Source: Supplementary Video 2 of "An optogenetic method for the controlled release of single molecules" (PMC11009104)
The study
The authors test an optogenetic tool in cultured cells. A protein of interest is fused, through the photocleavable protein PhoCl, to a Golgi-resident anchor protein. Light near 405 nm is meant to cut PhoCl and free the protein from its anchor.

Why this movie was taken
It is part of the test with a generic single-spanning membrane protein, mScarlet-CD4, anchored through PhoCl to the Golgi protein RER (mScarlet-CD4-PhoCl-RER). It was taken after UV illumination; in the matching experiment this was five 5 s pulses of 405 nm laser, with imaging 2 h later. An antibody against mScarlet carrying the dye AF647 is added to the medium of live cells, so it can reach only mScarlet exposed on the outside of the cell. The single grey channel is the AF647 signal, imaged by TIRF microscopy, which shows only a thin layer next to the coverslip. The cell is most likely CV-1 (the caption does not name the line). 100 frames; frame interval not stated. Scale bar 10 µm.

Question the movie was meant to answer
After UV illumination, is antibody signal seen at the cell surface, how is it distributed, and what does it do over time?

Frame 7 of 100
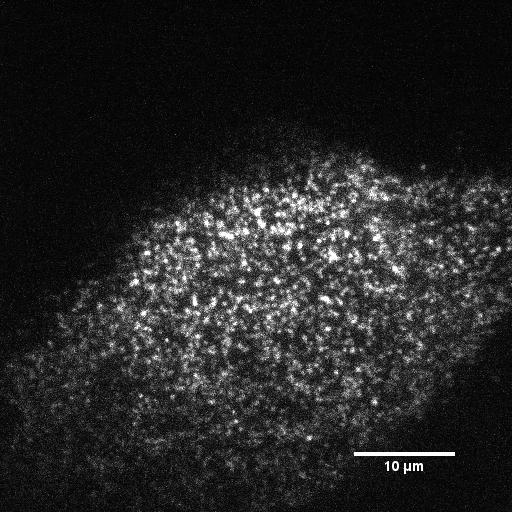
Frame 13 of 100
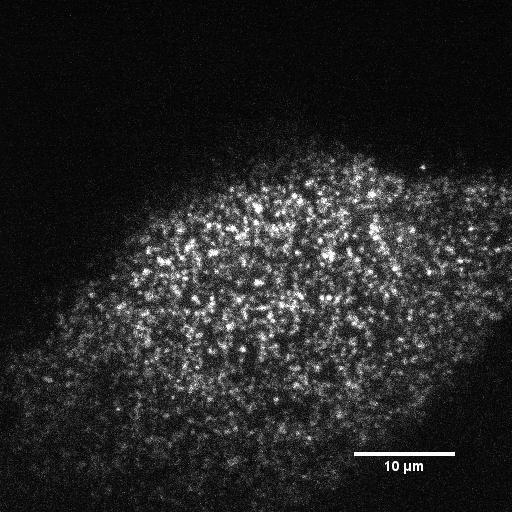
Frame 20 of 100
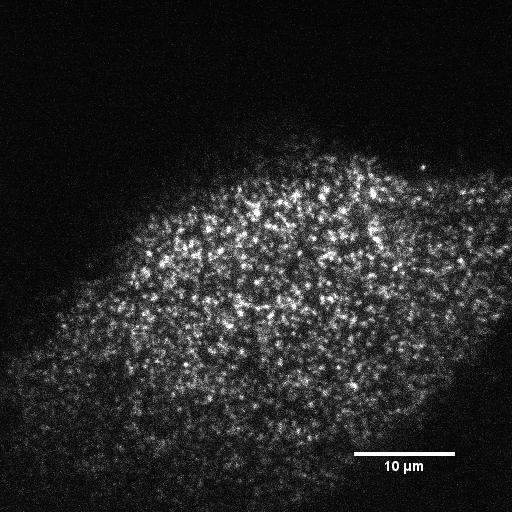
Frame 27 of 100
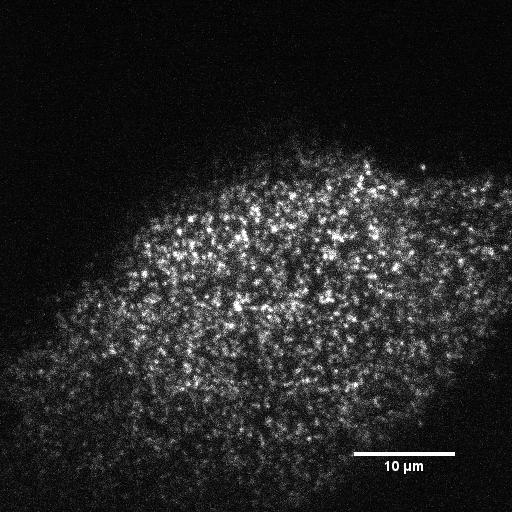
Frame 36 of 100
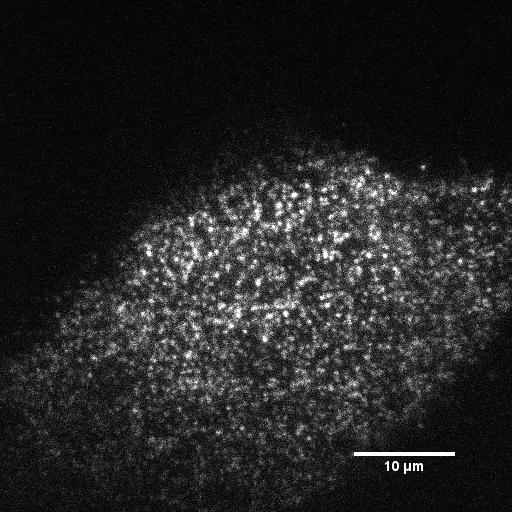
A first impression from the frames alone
Long-lived antibody-labelled line with a fixed straight part and a changeable end, within mobile CD4. Seen: label traces a thin line at one place from about frame 9, sharpest at 32-36. Its right end bends upward at 26-27, weakens, and returns as a hook near 36, while nearby puncta rearrange. Known: freely diffusing CD4 should not keep a line through this much turnover. Inference: a flexible membrane fold against the glass, a surface-connected or endocytic tubule still open to antibody, or CD4 slowed along a cortical fibre. The fixed base and changing end slightly favour a fold or tubule. The background predicts only surface exposure, not linear structure.

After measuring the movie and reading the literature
A faint line that chance could draw
In one cell, a faint straight line of labelled surface protein stays in one place for much of the movie, but shuffling the real dots makes an equally good line in 7 of 40 tries, so it has not been shown to be a separate membrane structure.

The tests that would settle this (membrane dye, actin marker, acid wash, molecule tracking) cannot be run on a one-channel movie, and the test the reader named as a refutation came out against a distinct structure. This is one line in one cell.

After light releases CD4 from the Golgi, antibody-labelled CD4 covers the lower cell surface as dense puncta. The reader saw a thin line that seemed to outlast them and suspected a fold or tubule.

The line is in the pixels. Its straight core is about 3 µm long and as narrow as a single spot; averages over frames 31-38 stretch it to about 5 µm. It is there from frame 1, strongest in about frames 5-48, and fades near the end, right part first. Stage drift and camera rows do not explain it. The 'flexible hook' is weaker: signal lies in one place in frames 17-28 and in a neighbouring place in frames 29-40, which fits passing puncta at least as well as a bending end.

Does the line need a structure? Against random segments its core is in the top 0.03%. But it was picked by eye, so it must be compared with the best line anywhere in the cell. Moving and rotating real puncta trajectories gave an equal 5 µm line in 7 of 40 trials and an equal 3 µm line in 31 of 40. A persistence score was matched in 1 to 11 of 19 surrogates, depending on window. Against chance, only 1 of 56 phase-randomised movies match the 5 µm line in frames 9-37, although 6 and 8 of 44 match it in two other windows. That null erases the spotty texture, and the paper's unrelated FGF2 movie beats it as well, so I weigh it less. The shuffles err the other way, being generous to chance. The two nulls disagree, and the data do not decide between them.

The reader's premise also fails in part. Some of the whole pattern survives 80 frames, so puncta do not redistribute freely. Turnover on the line is not exceptional and shows no preference for its axis.

I put chance alignment at about 50%, topography 25%, actin template 18%, tubule 5%, optics 2%. 'Not real' here means not established as a distinct structure; the pixels are real. The paper reports only mobile spots, and its authors call this movie too dense to track. If it were a structure, the nearest precedents are actin-dependent 'ghost fibres' of GPI-anchored proteins and topography-driven false clustering. Interest is low.

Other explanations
All untested for cause.
1. Membrane topography (ridge or fold nearer the glass), about 25%. For: fixed row, narrow width, spots along it change between blocks while the line stays; topography is known to pattern antibody-labelled surface proteins. Against: no membrane marker; other lines in the cell score as high.
2. Template by a cortical actin fibre, about 18%. For: 'ghost fibres' with unchanged diffusion are reported and turnover here is ordinary. Against: no actin channel; no significant axis-biased motion, and at lag 4 spread was wider across than along (8th percentile).
3. Surface-connected or endocytic tubule, about 5%. For: changing end. Against: the hook sits in two places with gaps of contrast near or below 1.0, which fits unrelated puncta; no scission or directed transport seen.
4. Optical fringe, camera row or compression, about 2%. Against: fades while edge fibres stay; no row pattern; similar lines at other angles. No uniform-dye image exists to exclude it fully.

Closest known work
PMC13113970 (opened, passages), the nearest: fibre-like 'ghost' patterns of GPI-anchored protein in TIRF, actin-dependent, with diffusion about 0.31 µm²/s unchanged by treatment. Same: linear surface pattern in TIRF with ordinary mobility. Differs: GPI and inner-leaflet probes, actin marker, drugs, many fibres. Left as new, if the line is a structure at all: one weak line of antibody-labelled CD4.
PMC11217499 (opened, passages): topography makes randomly spread surface proteins look clustered; AF647 antibodies on live cells plus DiI. Same: label, live basal membrane. Differs: clusters, not a line, and a marker that settles it.
PMC5500227 (opened, passages): cortical actin transiently confines Kv channels. Same: membrane protein organised by actin. Differs: actin imaged; the effect was lost without the channel's intracellular domain.
PMC11236984 (abstract only): interference fringes overlay usual TIRF illumination.

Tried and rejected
Drift and fixed spot: stable. Camera rows and stripe spectrum: nothing at y 307 in the dark strip. Axis-biased motion: none significant. Slowed molecules on the line: 80th percentile at lag 1, 69th at lag 3, about median from lag 8; not exceptional. Cell-wide excess of lines: none against trajectory shuffles, but present against phase-randomised movies; Supplementary Video 1 beats that null too. A within-line profile correlation rising to 0.34 at lag 30 is unexplained and rests on 20 frame pairs. Limits: windows partly chosen after seeing the line; frame interval unknown, so no real-unit diffusion. Not runnable: membrane dye, actin marker, acid wash, uniform-dye fringe control, single-molecule tracking.

